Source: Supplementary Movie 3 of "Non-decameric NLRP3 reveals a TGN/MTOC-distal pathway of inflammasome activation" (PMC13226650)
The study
NLRP3 is a protein that senses cell stress and, when activated, can gather into a bright spot called a speck. The authors compare normal (WT) NLRP3 with a version lacking exon 3 and film where each goes in living human macrophage-like cells, relative to microtubules and the microtubule organising centre (MTOC).

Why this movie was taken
It is one of the live recordings of WT NLRP3. THP-1 cells lacking their own NLRP3 were given WT NLRP3 fused to mNeonGreen (green), differentiated with PMA, primed with LPS and stimulated with nigericin (10 µM) while imaging. Microtubules are labelled with SiR-tubulin (magenta). Confocal, 63x objective. Three stacked panels show the same field: merge (top), microtubules (middle), NLRP3 (bottom). The printed clock appears to be hours:minutes and runs from 00:00 to 01:07, with 85 frames about 48 s apart; whether 00:00 is exactly when nigericin was added is not stated. There is no scale bar in the first or last frame.

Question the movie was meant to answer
Does the distribution of WT NLRP3 change after nigericin, when, and where in the cell relative to the microtubules?

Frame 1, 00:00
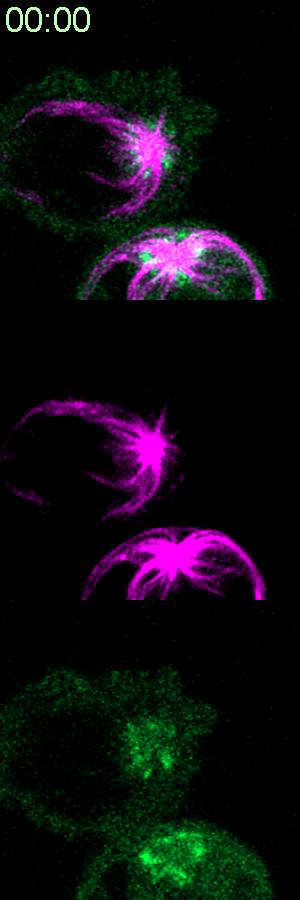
Two macrophage-like cells hold the starting arrangement of a danger sensor before any single speck has formed. In each, microtubules fan out from one MTOC and arc around a tubulin-poor region that is probably the nucleus. These tracks carry dynein cargo inward and help keep the Golgi gathered beside the MTOC.

WT NLRP3-mNeonGreen is already unevenly distributed: a faint pool fills the cytoplasm, and brighter patches cluster around the MTOC, forming a broken ring about the tubulin hub in the lower cell and a dimmer, grainier cluster in the upper one. This pattern fits NLRP3 on Golgi membranes. In other work, inactive NLRP3 forms membrane-bound cages, and a basic stretch encoded by exon 3 binds the lipid PI4P there; with no Golgi marker here, that identity is a guess.

Nigericin exchanges potassium for protons, so cells lose potassium and their Golgi and endosomal membranes are disturbed. NLRP3 is then known to recruit NEK7 and nucleate ASC, activating caspase-1, which matures IL-1β and cleaves gasdermin D, leading to pyroptosis. The movie tests whether NLRP3 leaves these patches, and whether any speck assembles at the MTOC or elsewhere. The intact microtubule asters and multiple patches suggest little response yet, although time since nigericin is unknown.

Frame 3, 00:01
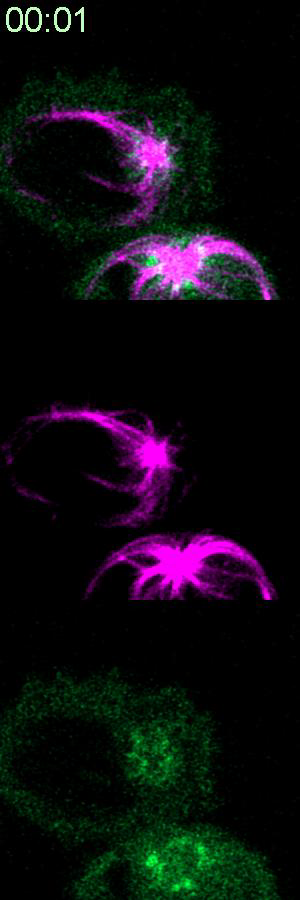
WT NLRP3 remains gathered around each MTOC and has not formed a single speck, but its perinuclear pool is rearranging. In the lower cell, the continuous stretches of the broken ring have given way to a few separate patches around the tubulin hub. In the upper cell, the brighter streaks beside the MTOC have become a finer, more even grain.

Ordinary remodelling of the membranes that probably hold NLRP3 could produce this within a minute or two. Early Golgi fragmentation, which nigericin causes in other work, would look similar, but so would a small focus shift, so I would not yet call it a response.

The microtubules still radiate from intact hubs. In the upper cell, one bundle curving away from the MTOC has splayed into looser strands, consistent with normal bending and turnover or with filaments moving through the optical section. The tracks for inward transport therefore appear to be in place.

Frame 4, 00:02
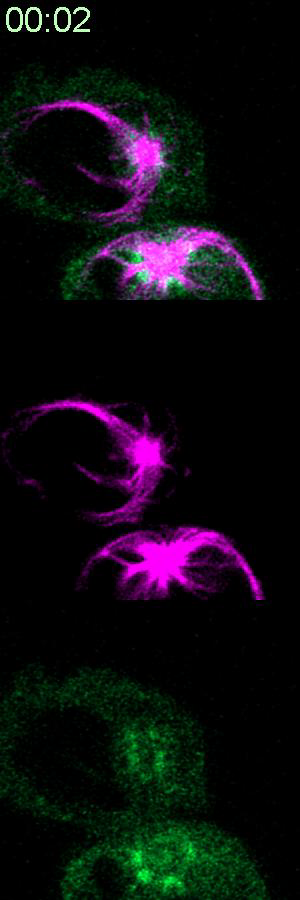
WT NLRP3 still sits as several patches around each MTOC, with no dominant speck, so the sensor remains in its membrane-like perinuclear pattern. In the upper cell, the fine grain has resolved back into short streaks flanking the tubulin hub, resembling those at the start. That reversal weakens the idea that the previous change was early Golgi fragmentation. Golgi-like membranes moving through the optical section would explain it better.

In the lower cell, the brightest patches lie on one flank of the hub and on its inner side, while the opposite flank is fainter. They remain separate, so this is probably reshuffling rather than convergence.

Both cells have shifted the same way, the lower one farther, so some real cell movement probably adds to any stage drift. Each microtubule aster travels with its cell and keeps its main bundles, showing that the MTOC and its tracks remain intact while NLRP3 stays beside them.

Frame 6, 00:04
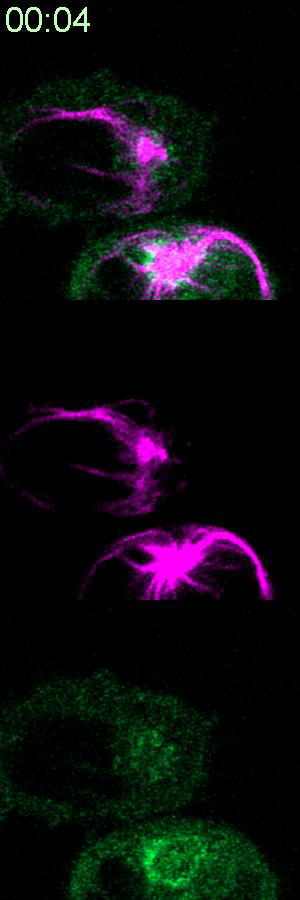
WT NLRP3 remains in a perinuclear, membrane-like pattern, and neither cell has formed a speck. In the lower cell, the separate patches have closed back into a thin, nearly continuous ring around the MTOC, brightest along the flank they already favoured. This return towards the starting pattern suggests that the patches were parts of one connected compartment, probably Golgi ribbon, and argues against lasting fragmentation so far. NLRP3 encircles the tubulin hub without accumulating at its centre.

In the upper cell, the NLRP3 streaks have softened into a dim grain over about two minutes, while the tubulin hub and its bundles have also faded. Loss of both signals suggests that this region is moving out of focus, so it is not good evidence that NLRP3 has left its membranes.

The lower cell's microtubules have gathered into a tighter bundle arching from the hub along the cell edge, probably by bending and sliding. The aster remains intact, so tracks for inward transport persist.

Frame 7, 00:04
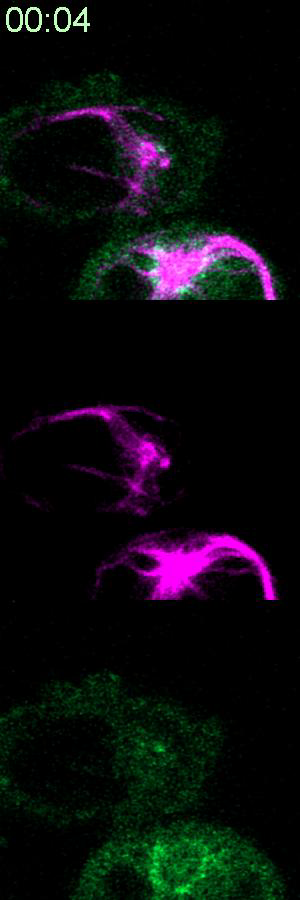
WT NLRP3 stays on its perinuclear, probably Golgi, compartment, and neither cell has a dominant speck. In the lower cell, the ring around the MTOC is still closed, although uneven: it is brightest along one flank and at a small patch on the far side of the tubulin hub, with the hub's centre still not enriched. The compartment has therefore held together since it closed from the separate patches seen at 00:01 to 00:02, which argues against progressive dispersal.

In the upper cell, a small NLRP3 spot beside the MTOC now stands out from the fading grain. The tubulin hub and the NLRP3 around it keep dimming together, so this part of the cell is still leaving the plane of focus. The spot could be one element lying at a slightly different depth, and I would not call it a nascent speck.

The upper cell's tubulin hub now resolves into a main mass and a small round focus beside it, perhaps a separated centriole or a bundle seen end-on. The lower cell keeps its aster and its thick bundle along the cortex, so tracks for inward transport persist.

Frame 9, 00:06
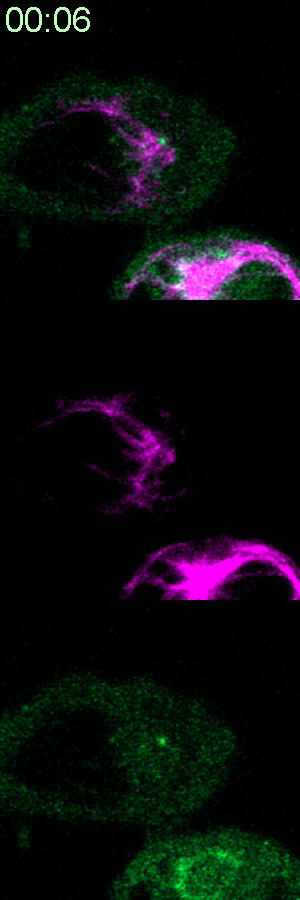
In the upper cell, one compact WT NLRP3 spot beside the MTOC now outshines its surroundings, a possible but weak candidate for a nascent speck. A spot at about the same place beside the hub has been visible since 00:04, and the grains around it have faded, so it stands out partly because its neighbours are disappearing. The tubulin hub has dimmed over the same minutes, which suggests that the section is sliding off the MTOC region and leaving one NLRP3-rich vesicle or Golgi element in view. The cytoplasmic pool has not visibly drained, which also argues against speck assembly. Persistence and growth would decide.

The lower cell keeps its NLRP3 ring around the MTOC, still strongest on one flank, so nothing there suggests speck assembly.

The upper cell's ruffled margin has smoothed, perhaps through ruffle retraction. Its round tubulin focus has merged back into the hub, making a separated centriole less likely. The lower cell's cortical bundle has loosened into parallel strands, but both asters persist.

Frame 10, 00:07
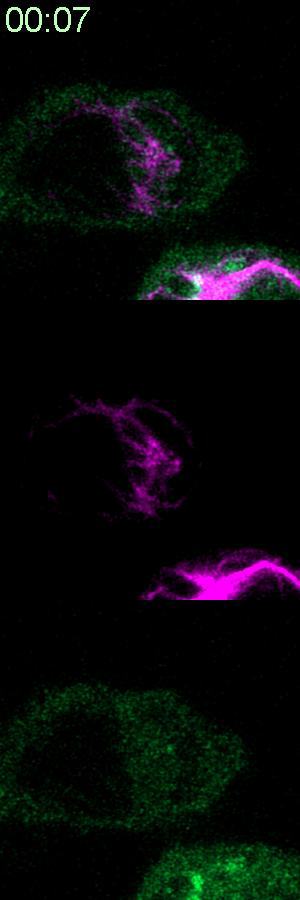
In the upper cell, WT NLRP3 has not kept its compact spot: only a faint grain remains near the MTOC, barely above the cytoplasmic pool. Mature inflammasome specks are typically stable once assembled, so this weakens my nascent-speck reading. A NLRP3-rich vesicle or Golgi element passing through the optical section fits better, although a real seed could also have left focus. The cytoplasmic pool still looks undrained.

In the lower cell, NLRP3 is concentrated in a bright patch on its favoured flank of the tubulin hub, with a weaker patch across from it. The cell has slid farther out of view, cutting off part of the ring, so I cannot call this convergence onto one site.

The lower cell's parallel cortical strands have drawn into one taut bundle running from the hub, with a looser loop outside it, probably through sliding and bending as the cell moves. Both asters persist, so inward transport tracks remain.

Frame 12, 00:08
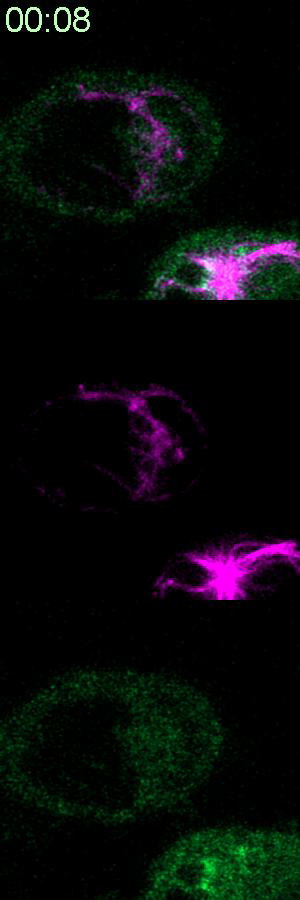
The upper cell is rounding up, and its WT NLRP3 now lies as an almost even haze with no speck. Its pointed end draws in steadily to leave a smooth oval, and peripheral microtubules follow the new contour. Actomyosin retraction of a protrusion, or swelling as nigericin upsets ion balance, could do this within a minute or two, although a higher optical section through a domed cell would also look rounder. The last NLRP3 grains beside the MTOC have gone from this section. Since the first minutes they have dimmed in step with the tubulin hub they surround, while the cytoplasmic haze has stayed level. NLRP3 released from membranes should have brightened that haze, so the Golgi-like region has more probably slid out of the plane than emptied. The absent spot further weakens the nascent-speck reading.

In the lower cell, the bright NLRP3 patch has loosened into smaller, dimmer pieces on the same flank of the hub, bordering a round void that is probably a vacuole. A weaker patch persists across the hub. NLRP3 is therefore not converging on the MTOC, even though its aster radiates clearly and its tracks remain intact.

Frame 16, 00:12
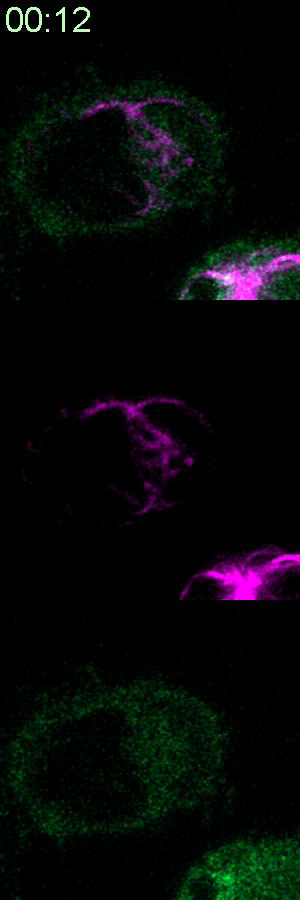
In the upper cell, WT NLRP3 has appeared as an even cytoplasmic haze for about four minutes, with no speck. Distinct microtubule strands are still sharp beside the nucleus, but the MTOC itself is no longer resolved as a bright hub, so this section probably lies away from the perinuclear compartment. The haze is no brighter than when the grains were visible, which gives no support to their release into the cytosol. The cell keeps its oval shape without obvious swelling, and faint projections, probably ruffles or filopodia, appear at its margin, so there is no sign of lytic death.

In the lower cell, NLRP3 gathered into a bright arc between the MTOC and the round void at about 00:09 to 00:11, as the patch across the hub faded. A thinner NLRP3 rim briefly outlined the rest of the void, and microtubules bowed around it, supporting a vacuole or swollen endosome. NLRP3 may coat part of its membrane, or nearby Golgi may be pressed against it. The arc then dimmed into patches as the cell slid farther out of view, so this is not speck assembly. Both microtubule arrays remain intact.

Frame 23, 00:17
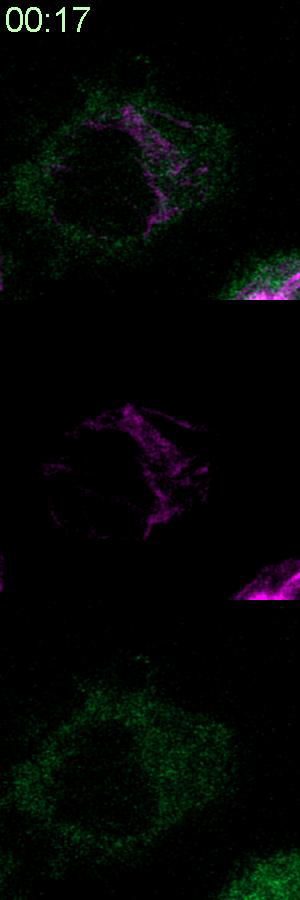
In the upper cell, WT NLRP3 has now remained a diffuse cytoplasmic haze for roughly nine minutes, excluded from the probable nucleus and without a speck. The bright tubulin hub has not returned either, so the section still seems to miss the MTOC and the compartment around it. The haze therefore reports the soluble pool, which is undrained, and says little about whether NLRP3 has left its membranes.

The cell also reshapes: its smooth oval outline gives way to an angular, ruffled margin with short projections. The earlier rounding was therefore temporary, and actin-driven edge activity fits better than progressive swelling or pyroptotic lysis. Its microtubules reorganise with it. The long arcs over the nucleus shorten or leave the plane, leaving a fan that spreads from one apex along the nuclear edge.

In the lower cell, NLRP3 still formed a few bright patches beside the MTOC at about 00:14 to 00:16, with the void at first still bordered by microtubules. The hub has since mostly left view, so the remaining haze there cannot show whether those patches dispersed.

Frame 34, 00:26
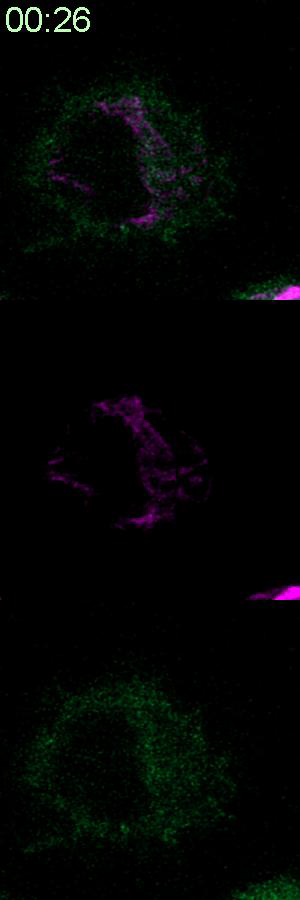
WT NLRP3 in the upper cell is still dispersed and unassembled, about eighteen minutes after its perinuclear grains disappeared. The haze fills the cytoplasm on all sides of the probable nucleus, densest where the microtubule fan lies, with no lasting spot at the fan's apex or elsewhere. Speck assembly usually drains the soluble pool quickly, so nucleation has probably not happened here. Slight late dimming affects tubulin too, so bleaching or focus explains it better than NLRP3 consumption or leakage.

The cell rounds again by 00:20, then keeps small projections, so its shape is fluctuating and my earlier view that rounding had simply ended was too firm. Retained cytoplasmic NLRP3 and nuclear exclusion argue against lysis. Microtubules still run from apex to the opposite nuclear edge, but long strands give way to shorter, curved segments, through bending, turnover or a changed section.

The lower cell shows a thick microtubule bundle arching over a dark, rounded region, probably nucleus or vacuole, before moving almost out of view; its NLRP3 response cannot be judged.

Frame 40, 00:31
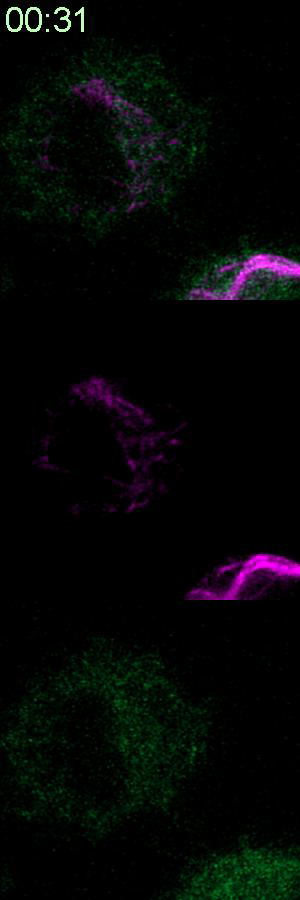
WT NLRP3 in the upper cell stays dispersed through the cytoplasm, with no speck 23 minutes after its perinuclear grains left view. The probable nucleus stands out as an NLRP3-poor area around 00:29, then blurs slightly by 00:31 as tubulin along its lower edge also fades, so a changed section explains this better than NLRP3 entering the nucleus. Retained NLRP3 and small, changing projections at the margin still argue against lysis. Microtubules keep hugging the nuclear edge below a dense apex. That apex is probably a bundle crossing the nuclear rim rather than the MTOC, which lay midway along this flank of the nucleus in the first minutes.

The lower cell returns partly to view, its NLRP3 an even haze beneath and around a thick, arching microtubule bundle. No patches or speck appear in this exposed part, but its hub may still be hidden, so its response cannot be judged. Both cells repeatedly shift together, so field drift, rather than the migration I suggested earlier, probably explains much of the lower cell's sliding.

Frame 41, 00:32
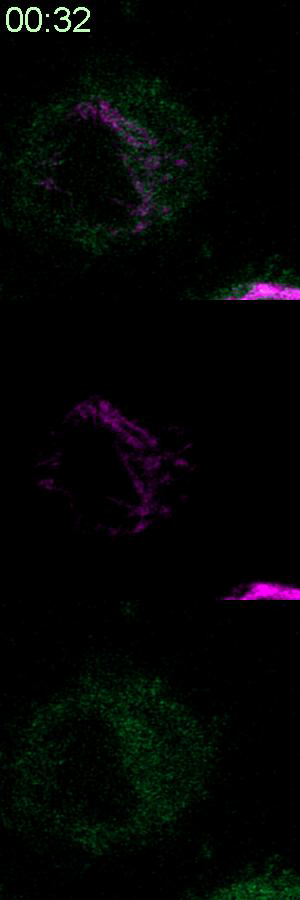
WT NLRP3 in the upper cell remains spread through the cytoplasm without a speck, and little has changed in this minute. The probable nucleus is again a clear NLRP3-poor area with a sharp border on the side facing the microtubule fan, where the haze is densest. The quick return of this border supports the earlier view that its blurring came from a changed section, not from NLRP3 entering the nucleus. Continued exclusion and retained cytoplasmic signal suggest that the cell is still intact.

Its microtubules resolve into clearer strands running from the apex along the nuclear edge to the far side of the cell. The array therefore persists, and the earlier fading of tubulin there was probably also a section effect rather than depolymerisation. NLRP3 does not concentrate at the apex despite these tracks.

Both cells shift together by a similar amount, consistent with field drift. This leaves only the lower cell's edge and the crest of its thick bundle visible, so its NLRP3 response cannot be judged.

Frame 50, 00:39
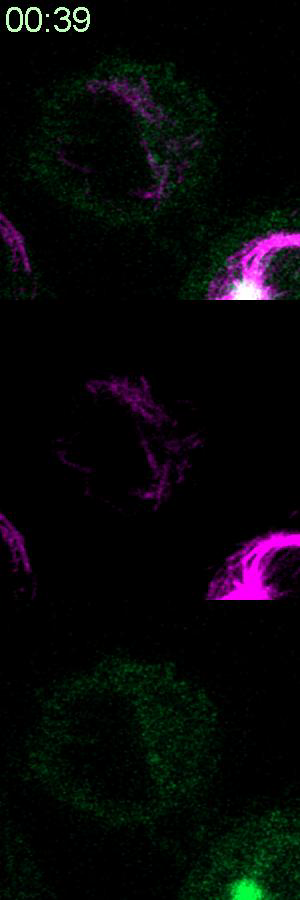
The lower cell has gathered WT NLRP3 into one bright, compact spot at its MTOC, the first convincing speck in this movie. The spot sits on the tubulin hub where the microtubules converge, a centre that was not NLRP3-enriched early on, when patches only surrounded it. The patches are no longer evident in the exposed part, so the earlier lack of convergence did not last. Assembly occurred unseen, sometime after the hub left view around 00:17; drift has merely revealed it now.

In other work, dynein carries NLRP3 inward along microtubules, and NEK7 at the centrosome supports its activation. Inward transport, nucleation on the spot, or both could explain this. A cytoplasmic haze remains and the aster is intact, so recruitment is incomplete and the cell has not obviously lysed.

The upper cell keeps its NLRP3 dispersed around the probable nucleus. A tiny grain appears at the nuclear edge around 00:38 but is faint now, too weak to call a seed. The two cells are responding asynchronously.

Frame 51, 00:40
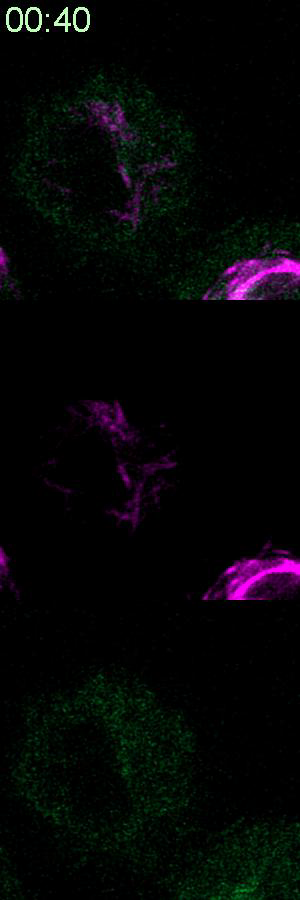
The lower cell's MTOC has drifted out of view again, so the absence of the bright WT NLRP3 spot does not mean the speck has come apart. Both cells shifted together by enough to carry the hub past the edge, and specks are usually stable once formed. In the exposed part, the NLRP3 haze beside the microtubule bundle has begun to thin, by about a fifth since 00:39, while a faint haze now reaches farther beyond the bundle. Recruitment into the speck would drain the pool, and a swelling or leaking cell would spread it outward. A faint NLRP3 streak lies along the thick bundle. This could be sensor on membranes or cargo near these tracks, but in a single frame it could also be glow from the nearby speck or tubulin signal leaking into the channel.

The bundle now reads as one sharp arch bordering the dark region, with looser strands outside, probably because a different part of the array is exposed.

The upper cell still holds NLRP3 dispersed around its probable nucleus, without a speck. The tiny grain at the nuclear edge has not grown, and the microtubules remain, with strands branching toward the cell margin.

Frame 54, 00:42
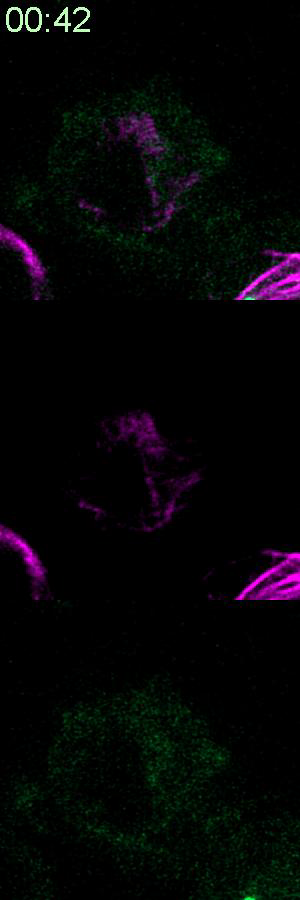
The lower cell again shows a bright, compact WT NLRP3 spot. It lies at the limit of the view, where several microtubule bundles run together toward the probable MTOC. Its return with the drift supports the earlier reading that the speck had gone out of view rather than come apart, and fits a stable assembly at the hub. Meanwhile the NLRP3 haze beside its bundles has fallen to less than half its level at 00:39, and a faint haze spreads well beyond them toward the upper cell. The upper cell's haze barely changes, so bleaching or a shared focus shift does not explain this. The speck is probably consuming the soluble sensor while the cell swells or starts to leak. Because the spot is cut off, its growth cannot be judged.

The upper cell keeps NLRP3 dispersed and excluded from the probable nucleus. The faint grain at the nuclear edge has not grown into a seed. Its margin becomes more angular, with a small NLRP3-containing projection, probably a ruffle, and nearby microtubules draw into a clearer V, so it remains active without obvious lysis.

A third cell's thick, curved microtubule bundle, in view since about 00:36, borders the upper cell, with no NLRP3 speck in the exposed part.

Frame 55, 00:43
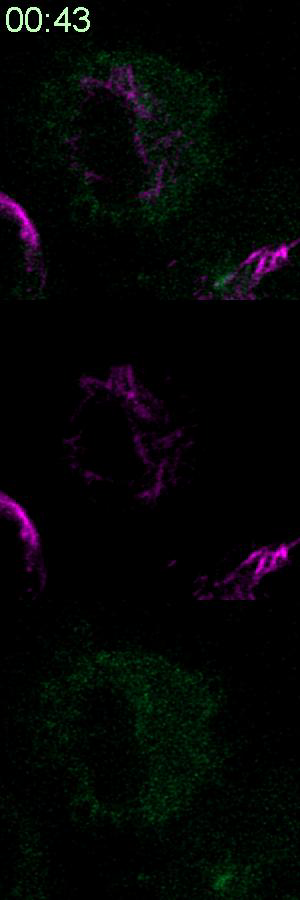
The lower cell's bright WT NLRP3 spot now reads as a softer, dimmer, slightly elongated patch with a small halo. It lies more fully within view, at the end of the microtubule strands where they thin into fragments. Its tubulin has changed too: the long parallel bundles are replaced by a shorter, branched cluster. The whole field jumped and the section changed within about a minute, so a speck seen out of focus is likelier than speck disassembly. No dense tubulin hub is resolved beneath the patch, so this frame does not itself confirm that it sits on the MTOC. The cell's cytoplasmic NLRP3 remains far fainter than at 00:39 and extends as a thin veil beyond its microtubules, as expected if the cell is swelling or leaking after speck assembly. Real microtubule loss may therefore add to the focus effect.

The upper cell's probable nucleus is now a sharply bounded, narrow NLRP3-poor oval, with microtubules running along both sides. Surrounding NLRP3 remains dispersed, without a speck. The bright MTOC of the first minutes is still not in this section, so the missing perinuclear grains say nothing firm about release from membranes. Continued exclusion and a bright cytoplasm argue against lysis of this cell.

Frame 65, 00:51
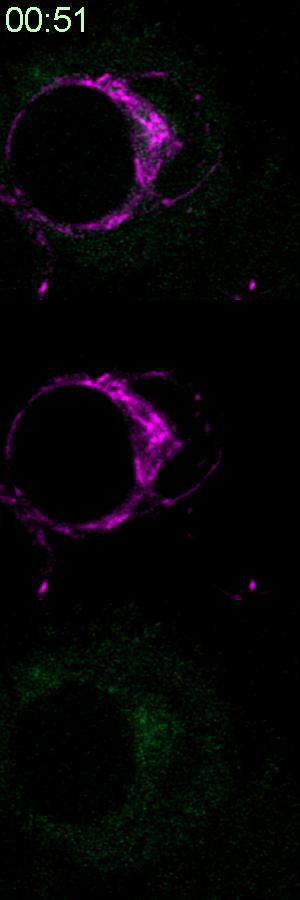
The upper cell is changing state: its WT NLRP3 is leaving the cytoplasmic haze, and the first sign of a collection away from the MTOC appears. Until 00:49 NLRP3 fills the cytoplasm and the nucleus is an irregular oval. By 00:51 a continuous microtubule cage outlines a larger, almost circular nucleus, the haze has thinned by roughly a third and reaches farther out, and a diffuse NLRP3 smudge lies against the nuclear edge, well away from the hub. In companion recordings of this system, nuclear rounding and thinning haze likewise accompany speck formation. Swelling and early pyroptosis are therefore plausible, although the section has also moved, because the star-like MTOC seen at the start is back in view.

With the MTOC returns a modest NLRP3 cloud around it, as in the first minutes. It follows the hub more than the equally clear cage elsewhere, arguing against tubulin signal leaking through. The perinuclear pool had therefore probably been out of the section rather than released. NLRP3 remains excluded from the nucleus.

The lower cell's patch lingered until about 00:44 and then left view. Its haze stayed very faint and its exposed microtubules dwindled to a few sparse strands, consistent with a cell dying after speck assembly.

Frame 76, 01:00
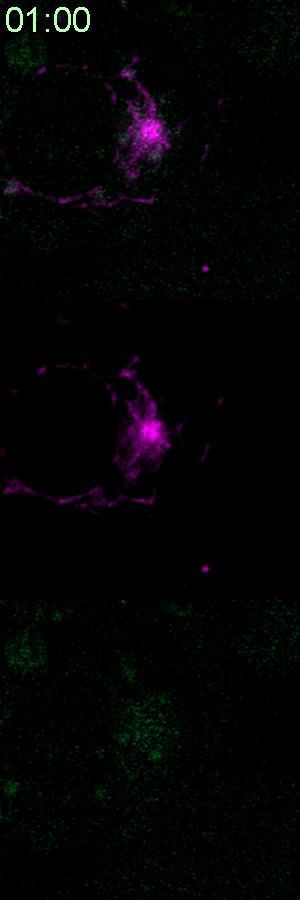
The upper cell has formed a WT NLRP3 speck, and it is not at the MTOC. The smudge at 00:51 becomes a round disc at 00:52 and a brilliant, compact spot by 00:53, outside the microtubule cage and nearly one nuclear diameter from the hub, yet within the cell's own haze. Its total signal more than doubles from 00:51 to 00:52, then stays similar as disc or point, so assembly takes only a minute or two and the alternation is a stable speck crossing focus. From about 00:55 it keeps its place relative to the hub, dimming to a disc again by 00:59. In other work nigericin also drives NLRP3 to both centrosomal and non-centrosomal sites (PMC11310477).

Between 00:49 and about 00:56 the cytoplasmic haze sinks almost to background, leaving a weak NLRP3 cloud around the MTOC that does not condense. Recruitment probably drains much of the pool. Lysis may add to this, since small proteins such as GFP pass gasdermin D pores but large ones such as LDH largely await rupture (PMC5682879).

The MTOC stays a bright star while the nuclear cage and outer microtubules thin into fragments. With the round nucleus, this makes pyroptosis the best reading, although no death marker is shown.

